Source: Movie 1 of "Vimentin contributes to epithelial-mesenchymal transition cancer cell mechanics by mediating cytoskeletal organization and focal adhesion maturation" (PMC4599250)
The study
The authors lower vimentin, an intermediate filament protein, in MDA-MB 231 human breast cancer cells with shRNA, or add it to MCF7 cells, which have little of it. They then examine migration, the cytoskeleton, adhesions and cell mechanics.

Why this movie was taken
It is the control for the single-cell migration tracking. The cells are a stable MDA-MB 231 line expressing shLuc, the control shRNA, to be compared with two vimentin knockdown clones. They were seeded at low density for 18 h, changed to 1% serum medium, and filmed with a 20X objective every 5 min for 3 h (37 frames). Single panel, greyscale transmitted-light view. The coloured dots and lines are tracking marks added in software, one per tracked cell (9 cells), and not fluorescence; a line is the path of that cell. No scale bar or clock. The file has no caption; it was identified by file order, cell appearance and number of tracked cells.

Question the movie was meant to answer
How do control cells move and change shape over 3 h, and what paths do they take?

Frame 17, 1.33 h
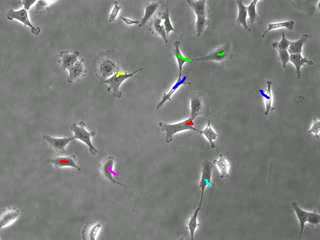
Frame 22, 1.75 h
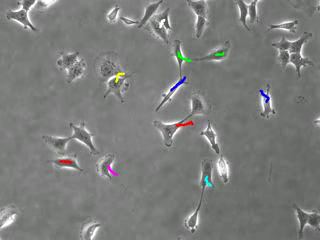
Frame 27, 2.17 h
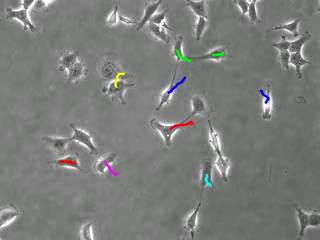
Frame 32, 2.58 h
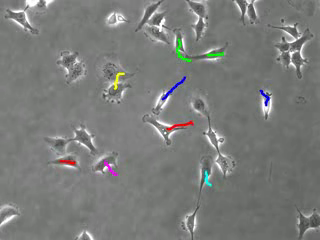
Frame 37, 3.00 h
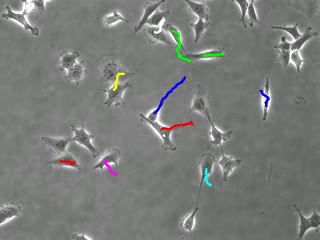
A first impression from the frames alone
After tether loss both partners travel apart faster, suggesting a cell-cell tether can act as a brake. Frames: the tether is present at 2.33 h and absent at 2.42 h. Both paths then lengthen faster, in opposite directions. Inference: mutual restraint was released. The speed-up lasts to 3.00 h, which is long for simple elastic recoil, so release may have allowed renewed crawling. New contacts at both fronts are a competing cause.

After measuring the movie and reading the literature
Two cells speed apart after their link snaps
When a thin strand joining two breast cancer cells snapped, both cell bodies moved apart about three to five times faster, but this clear two-sided speed-up was seen in only one of three snapped links where both cells could be measured, and ordinary release of the cell's tail plus contact with a neighbour can explain it.

Missing first: the decisive tests, cutting the strand or lowering contractility, cannot be run here, and the refuting test (was a cell already accelerating?) came out against the brake for the upper cell's front.

The observation is real. A thin strand between a three-armed cell and the upper cell of a joined pair is whole at 2.33 h and a stub at 2.42 h. It had formed in the movie and thinned as the cells separated. Marker speed then rises from 0.47 to 2.33 px/frame for the upper cell and 0.88 to 2.81 for the lower. Drift is too small to matter, and cell edges move likewise.

The brake is weaker. The upper front had already gone from 0.2-0.5 to 1.1-1.6 px/frame with the strand intact. At the break two of four edge thresholds show a further rise and two do not. The rear changed more, from 0.5-1.1 to over 2 px/frame. That fits a crawling cell whose tail lets go. The lower tip was almost still for about 40 min, began to advance just before the break, and met a neighbour at about frames 30-31; its body was fastest late, 3.2 px/frame in frames 33-37. Contact and release are confounded.

Other link losses are mixed. The red cell lost its contact with a small cell at frames 17/18 and then made its fastest run (8, 28, 38 px of track per 4 frames), which supports release of a held rear. It then lost a thin link to a rounder cell at frames 28/29 and slowed (40 to 18 per 8 frames). In knockdown Movie 3 a tether snapped at frames 26/27: the right cell jumped about 3.7 px and resumed its pace (0.49, then 0.48 px/frame). In Movie 2 both cells gained a little, near the marker step. So a clear lasting two-sided speed-up is 1 of 3 fully measured ruptures. Knockdown cells are slower and imperfect controls.

The paper uses the movies only for distance, velocity and directionality; Figure 1G-H shows end tracks, no time course. The idea is old: Davis et al. quote Abercrombie and Heaysman, 1953, on sudden acceleration when an adhesion breaks, and move a cell body by laser cutting. Slingshot migration is a related rear release.

My reading (about 65%, inferred): rear release added to existing crawling, helped by new contact below. A specific lasting brake is possible in this pair, not shown.

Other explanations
1) Tether as a true mutual brake with lasting speed-up. For: both partners change together for 35-40 min; red cell speeds for about 40 min after losing its contact at frames 17/18, though that was a short arm, not a thin tether, and rear release predicts the same; small rises in Movie 2. Against: upper front accelerates before rupture (the reader's refuting test, met for 1 of 2 fronts clearly); the red cell falls from 40 to 18 px per 8 frames after losing its thin link to the rounder cell between frames 28 and 29; Movie 3 right cell jumps about 3.7 px, then 0.48 px/frame (frames 27-31) against 0.49 before, with no new contact seen. About 15%.
2) New contact pulls or guides the cells. For: lower tip meets the neighbour at about frames 30-31 and is fastest later; upper cell nears the white-marked cell at about frames 32-37. Against: the upper rear speeds up at the break, before clear contact. About 17% as the main cause; likely contributor for the lower cell.
3) Elastic recoil alone. For: immediate retraction of the stub; the one-step jump in Movie 3. Against: motion lasts over 30 min. About 2%.
4) Marking or drift artefact. Against: edges agree, drift is small. About 1%.

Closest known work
Nearest opened: PMC4398973 (passages), Davis et al., Cell 2015. Same: cells joined by an adhesion build tension, and its release is followed by separation; laser cutting of the overlap moves the cell body away. It quotes Abercrombie and Heaysman 1953: when an adhesion breaks, release of stored elastic tension 'produces the sudden acceleration'. Differs: fly haemocytes, lamella overlap, seconds to minutes.
PMC6414652 (passages), Wang et al. 2019. Same: trailing-edge adhesion failure gives a sudden forward shift; MDA-MB-231 among the cells tested. Differs: recoil of fibre matrix, no cell-cell tether.
PMC5988567 and PMC4552721 (search openings only): contact inhibition of locomotion and forces in neural crest.
Left as new: only the length of the speed-up (over 30 min) after loss of a long thin strand, in one pair and confounded.

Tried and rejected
Whole-cell segmentation merged neighbours and lost the key cells (a check gave no output); only the isolated Movie 3 right cell was used, to frame 31, before it nears the image edge. Dark-blob centroids were contaminated by the overlay and unused. Movie 2 pair (tether gone by frame 25): 4 to 20 px (green) and 5 to 17 px (blue), in the hypothesis's direction but only one to three 2-px marker steps over 8 frames, and the blue cell gains a neighbour. Movie 3 green cell: 28, 8, then 24 px, a rise over the last window but not over the first, and not directed away from the partner. The unmarked partners of the red cell were not measured. MCF7 movies were sampled at a few frames only, so absence of ruptures there is not shown. A first version of this report said no other rupture supported a speed-up; that was wrong, because the red cell's loss at frames 17/18 is followed by one. Speeds are in px; no scale bar.

